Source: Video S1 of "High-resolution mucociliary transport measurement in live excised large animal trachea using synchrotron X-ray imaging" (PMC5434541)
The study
The authors use synchrotron X-ray imaging to follow glass beads on freshly excised normal sheep and pig tracheae, and test automated tracking for measuring mucociliary transport (particle movement by cilia), with and without rehydrating aerosols.

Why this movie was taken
It is a baseline run (no aerosol) in one sheep segment about 20 mm long, pinned vertically at about 37 °C and seen in dorsal/ventral view. Segments were normally mounted cranial end up; in the sheep, beads 103 µm in diameter were put on the ventral surface at the caudal end. Beads absorb X-rays and look dark; blue dots mark those detected and tracked by the software, and beads without reliable tracking are unmarked. Single panel, 30 keV, 1 s exposures, field about 16.6 × 14 mm. Analysis used ten 15 s blocks spaced 1 min apart, so the printed clock (0 to 9 min) advances in steps, with jumps between blocks. Playback is stated as 5x normal speed.

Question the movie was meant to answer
Do the beads move on the untreated airway surface, in what direction and how uniformly, and how well does the software follow them?

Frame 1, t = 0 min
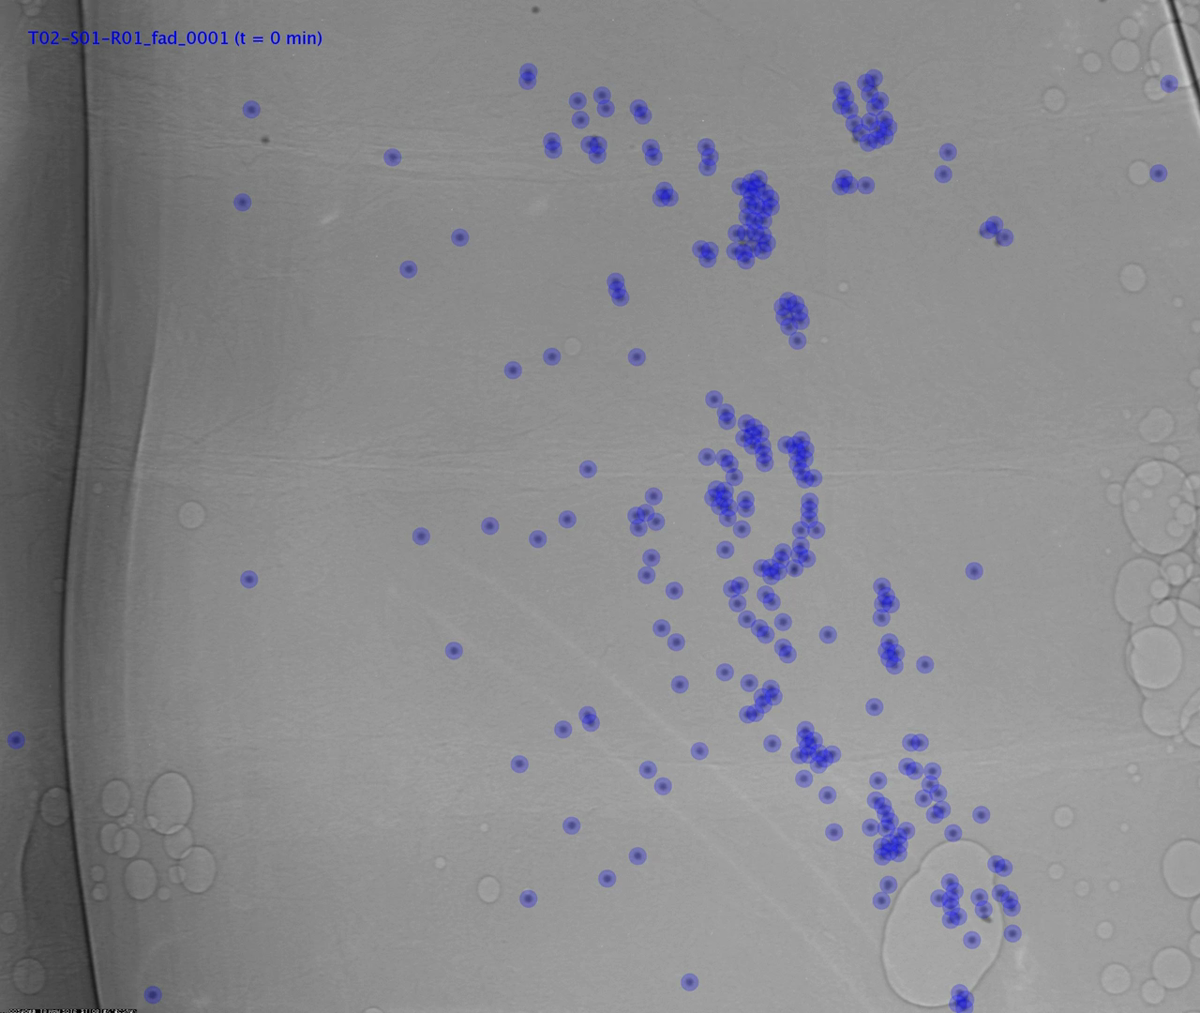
The tracheal lining works as a conveyor. Ciliated epithelial cells beat in a thin, watery periciliary layer, and their tips push the overlying mucus, secreted by goblet cells and submucosal glands, toward the larynx, carrying trapped particles out of the airway. Ion and water transport keeps both layers hydrated. An excised segment has no blood supply or central nervous input, but in other excised airways cilia keep beating if warm and moist. Cilia, only several micrometres long, and mucus are not resolved here, so the 103 µm beads report the combined result of beating, mucus coupling and load. With the cranial end normally up, clearance would have to lift them against gravity. This run tests that without added aerosol.

At the start, the surface carries an uneven load: beads form clumps and short strings along a loose lengthwise band reaching from the caudal end well toward the cranial end, with singles scattered beside it. Mucus strands probably hold some groups together, though clumped deposition could look the same. The spread suggests transport before recording began, but one frame cannot separate that from placement or show any speed. Rounded outlines, mostly along the margins, are probably gas bubbles in surface liquid, which could locally obstruct or divert transport.

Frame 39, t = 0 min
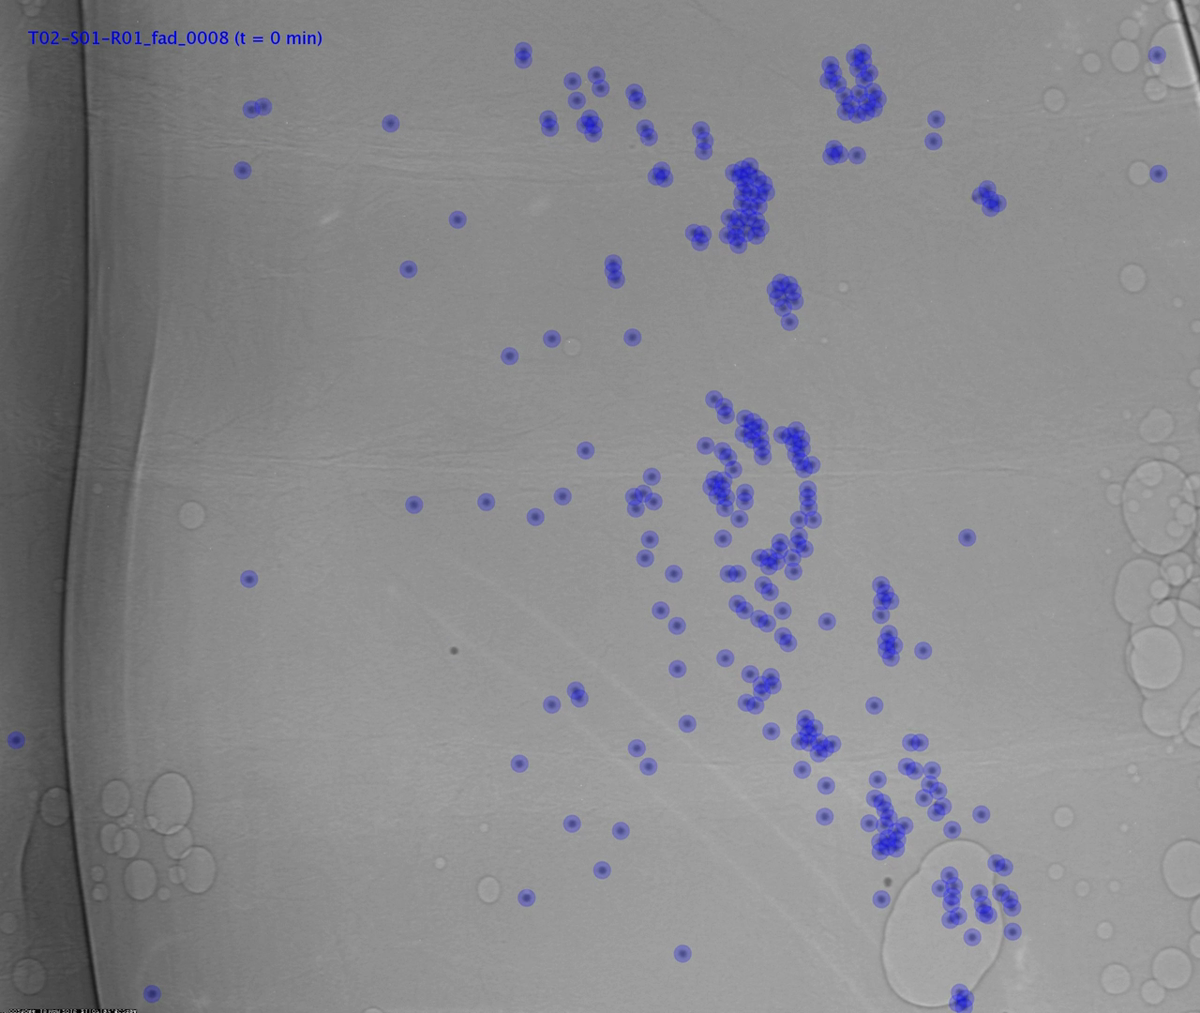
The ciliated lining is carrying beads without added aerosol, but coupling to the conveyor is patchy. Over this first stretch many beads advance toward the presumed cranial end, while the tissue edge and bubble outlines stay put, so specimen drift and settling under gravity do not explain it. The fastest singles cover just under 0.5 mm; seven 1 s exposures would put them near 4 mm/min at most.

Other singles stay still, and near the cranial end one bead climbs until it sits beside a stationary neighbour. Such close contrasts probably reflect local differences in mucus contact, hydration or ciliary beating. Load alone is a poor explanation: one large cranial clump moves nearly as far as fast singles, while another moves less than half as far. In the mid-length group, the leading bead holds still as followers close up slightly, perhaps along a tethered mucus strand. Groups over the large caudal bubble hardly move, possibly pinned by it. Tracking gains one moving bead but drops a stationary one.

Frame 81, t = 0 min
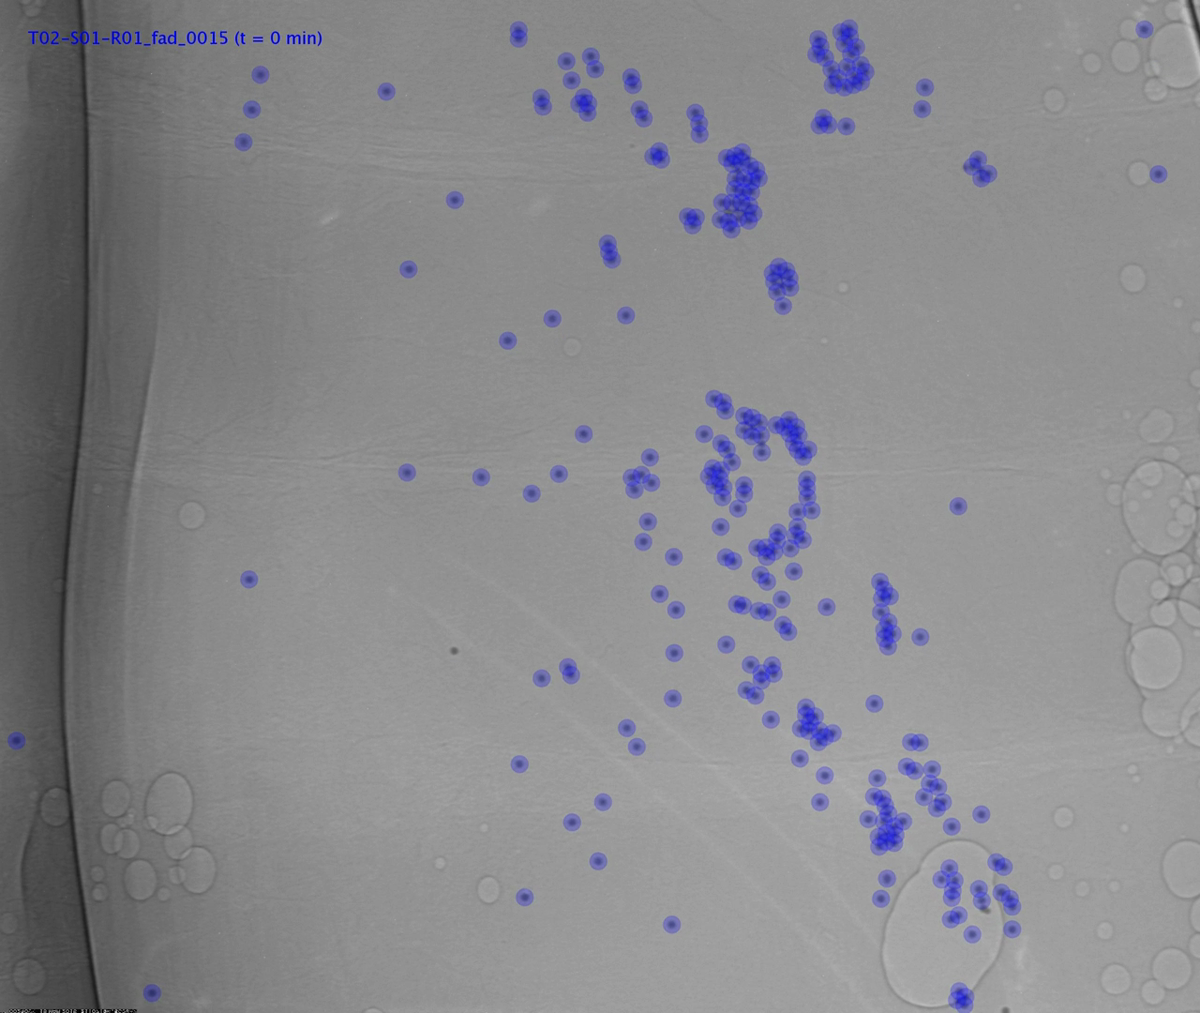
The conveyor runs on at nearly unchanged pace: the fastest singles again cover just under 0.5 mm, near 4 mm/min if seven 1 s exposures elapsed, so the lining is sustaining net transport, at least over these seconds. The cranial bead that had drawn level with a stationary neighbour has now passed it without being captured. The stationary bead therefore does not block the lane; it may sit on poorly coupled mucus, or at another depth in this projection.

Speed falls off in steps from lane to lane. The large cranial clump nearly matches the fast singles and its denser neighbour travels about half as far. Most of the mid-length group covers only about 0.13 mm (1.1 mm/min), and its front nearly stalls at 0.5 mm/min or less. Lateral to the main band, a short bead column compacts as its caudal cluster advances onto a nearly stalled cranial one. Together with the still-fixed leading bead, this suggests local drag or tethering ahead rather than uniformly weak beating. Beads over the caudal bubble creep at roughly 0.7 mm/min or less, some not moving at all.

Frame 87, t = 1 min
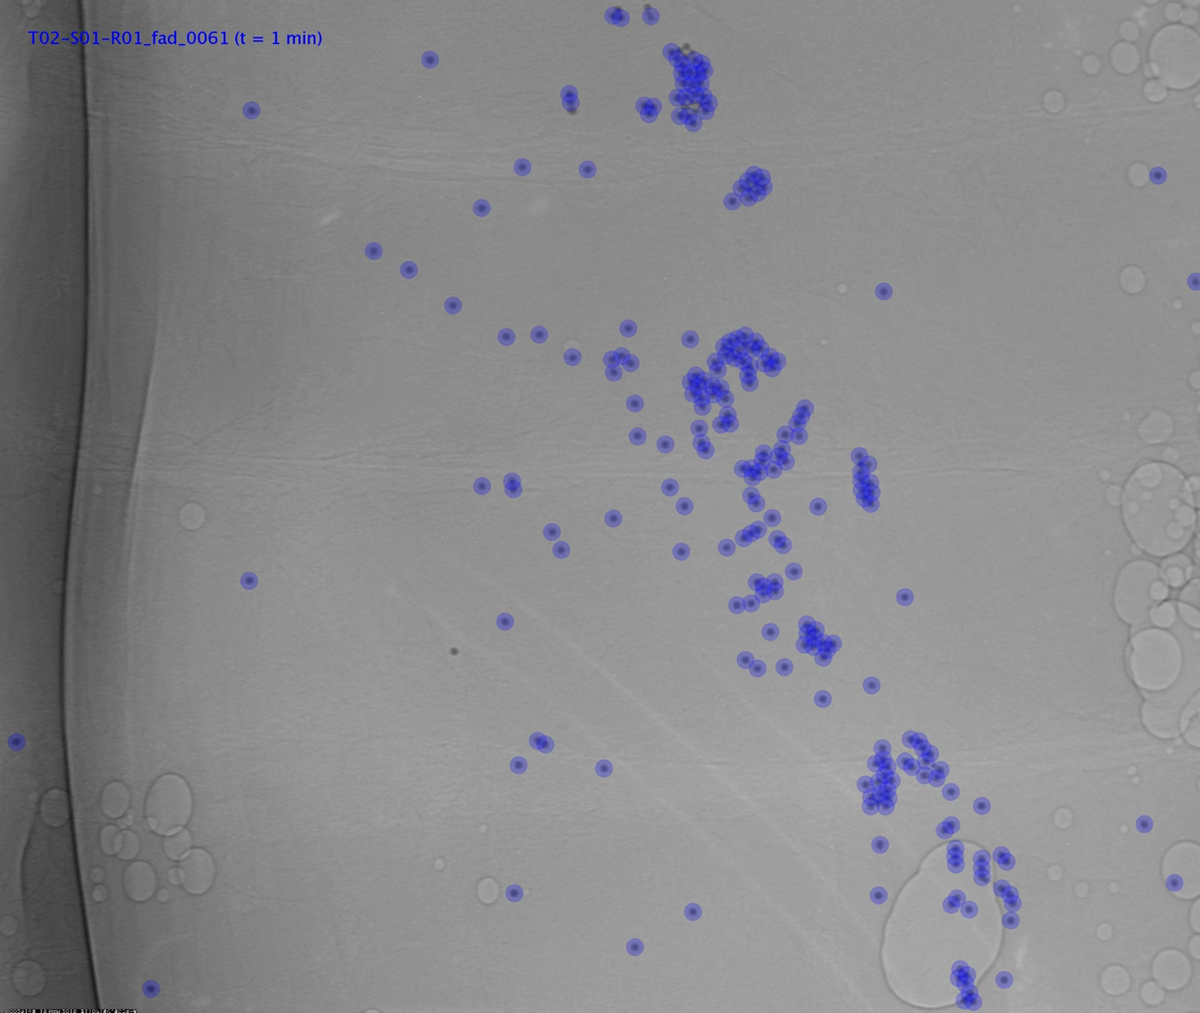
The lining keeps exporting beads across the recording gap: the large cranial clump has left through the cranial end of the field, while beads newly appearing near the caudal end suggest continued delivery from below. If frame numbers count seconds, 46 s passed. The denser neighbouring clump advanced about 1.6 mm (roughly 2 mm/min), and the fastest singles, if matched correctly, about 3 mm, so the earlier 4 mm/min pace probably persists.

The lateral column has shortened and travelled nearly 2 mm as a unit, and the mid-length group's front has advanced and gathered into an arc. That corrects my earlier reading: their leading beads were held only temporarily, perhaps until mucus strands yielded or moved on. Many paths slant toward the visible tissue edge, possibly following local ciliary alignment. One compact clump seems to have turned or rearranged, as uneven drag would cause.

Several singles remain fixed and beads over the caudal bubble only creep, so weak coupling there is lasting.

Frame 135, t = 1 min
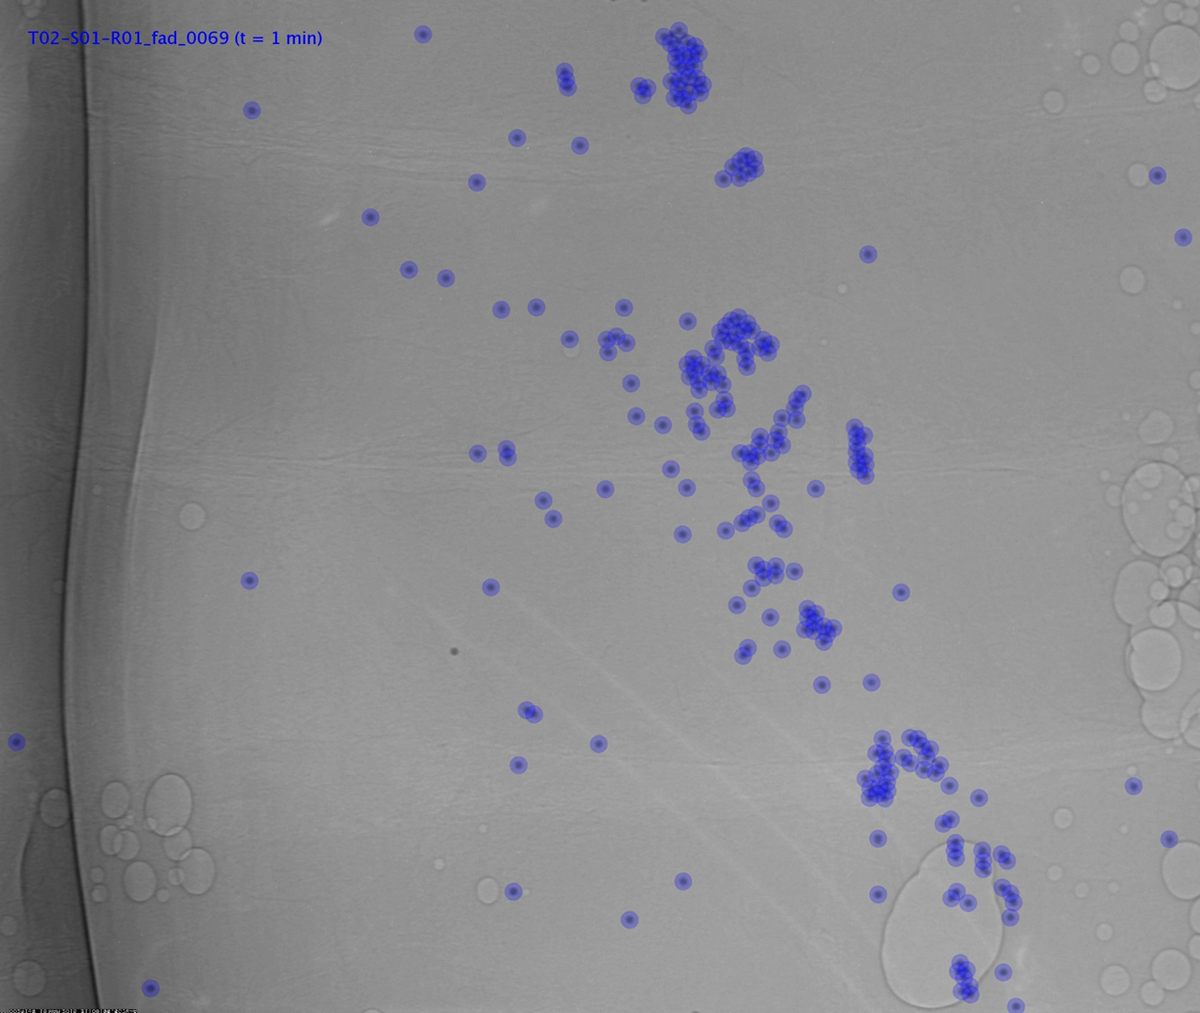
The lining keeps transport steady, and the speed pattern now looks set by region more than by how many beads travel together. If frame numbers count seconds, eight passed. Within the main mid-length band, arc, clumps and many lone beads advance together by about 0.25 mm (2 mm/min) with little change in shape, probably on one slower, cohesive mucus sheet. Singles flanking it cover 0.4 to 0.5 mm, and the lateral column about 0.4 mm despite its many beads, which argues again against load as the main brake. Caudal clusters manage roughly 0.1 mm or less.

The fastest beads, at over 0.6 mm (about 4.6 mm/min), pass the bubbles on the side opposite the visible tissue edge. That weakens my suggestion that bubbles generally obstruct transport, although projection may hide a depth difference.

Scattered beads remain fixed while neighbours go by, so poor coupling can be very local. Small groups leave cranially as another bead enters caudally.

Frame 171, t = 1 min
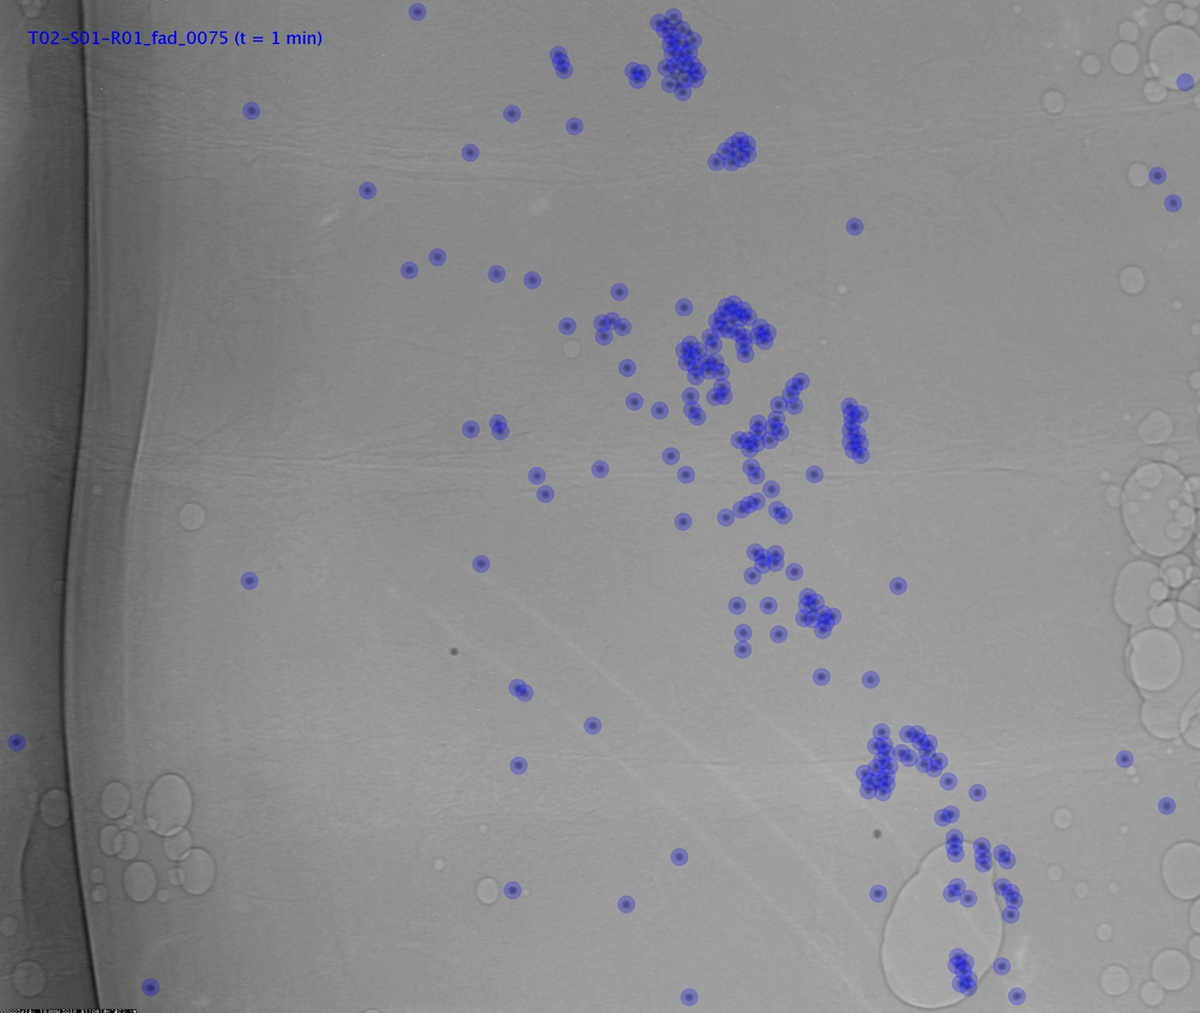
The lining keeps its regional speed pattern, so the differences probably belong to the surface or mucus beneath each group rather than to brief pauses. If frame numbers count seconds, six passed. The cohesive arc again advances about 0.2 mm (2 mm/min) without changing shape, the lateral column about 0.3 mm (3 mm/min), and the fastest singles about 0.5 mm (5 mm/min). Caudal clusters still manage 0.1 mm or less.

Coupling is less uniform than my "cohesive sheet" implied: in the caudal part of the main band, two singles stay fixed while groups beside them move about 0.17 mm. Nearby, a bead that had come up from behind and drawn past a slower neighbour now pulls clear at about 2 mm/min while the neighbour makes about 1. The two touched in projection but were never a travelling pair, so closeness alone does not mean a mucus link; the slower one probably has weaker mucus contact or more local drag.

Another bead enters caudally, continuing delivery. The software loses a nearly stationary bead above the large bubble, and a newly marked, motionless spot on a bubble may be a false detection.

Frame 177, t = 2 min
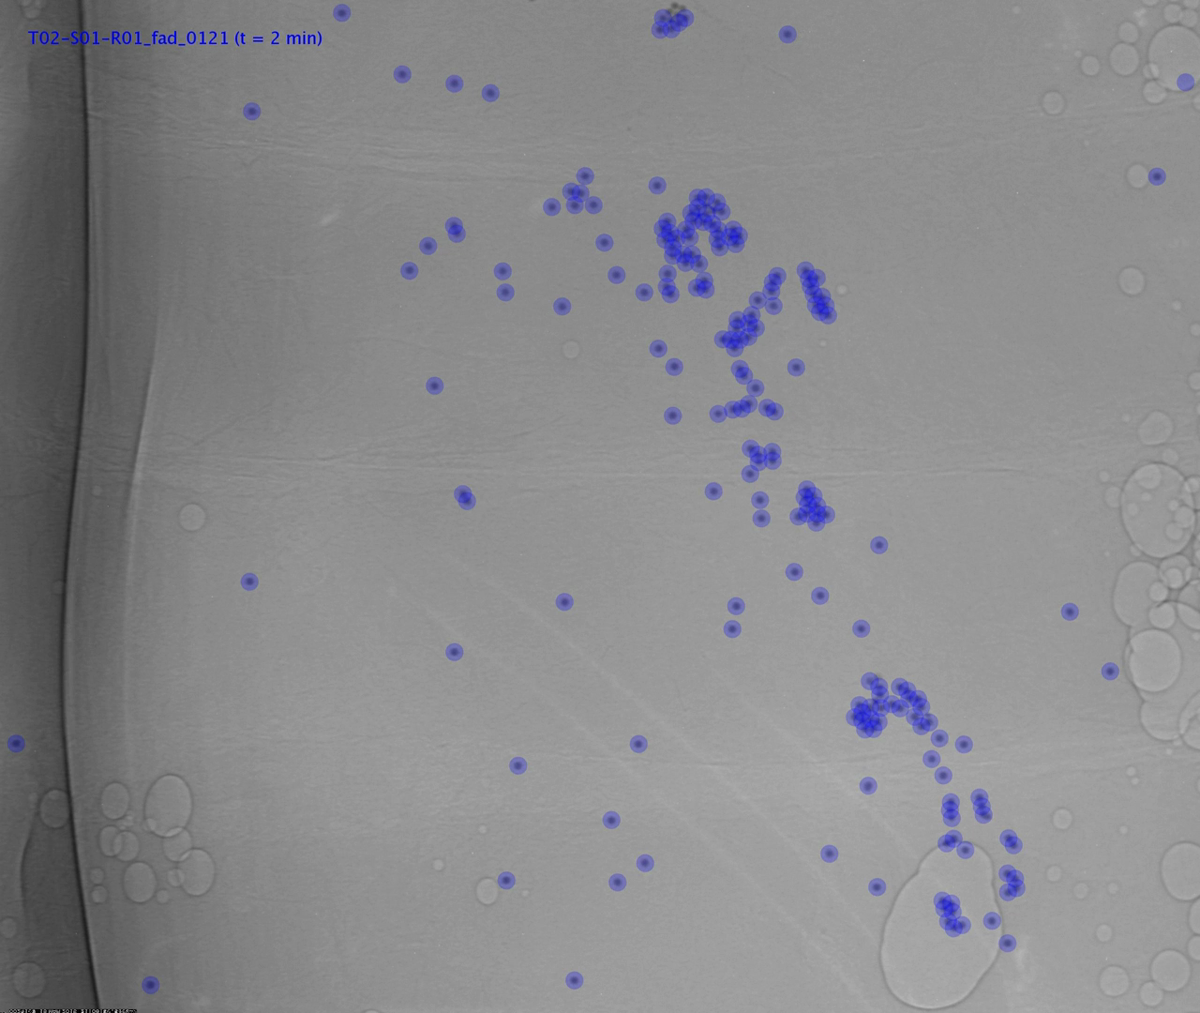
The lining keeps up its export into a third minute, and the longer interval reveals a stepped speed gradient along the main bead train. If frame numbers count seconds, 46 s passed. Caudal clusters advanced about 0.8 mm (1 mm/min), groups just cranial to them about 1.4 mm and the arc about 1.6 mm (2 mm/min). The gap ahead of the caudal clusters has therefore widened, so any mucus joining them must be stretching or parting.

Beads over the caudal bubble moved as far as the cluster beyond its rim. That corrects my pinning idea: slow transport belongs to this wider region, perhaps from thicker mucus or weaker ciliary drive.

Flanking pairs and singles covered about 2.8 mm. The lateral column kept its length but tilted toward the visible tissue edge over 2 mm, as sideways shear would produce.

The largest cranial clump has left, while several singles remain fixed. Tracking now marks one stationary bead it previously missed.

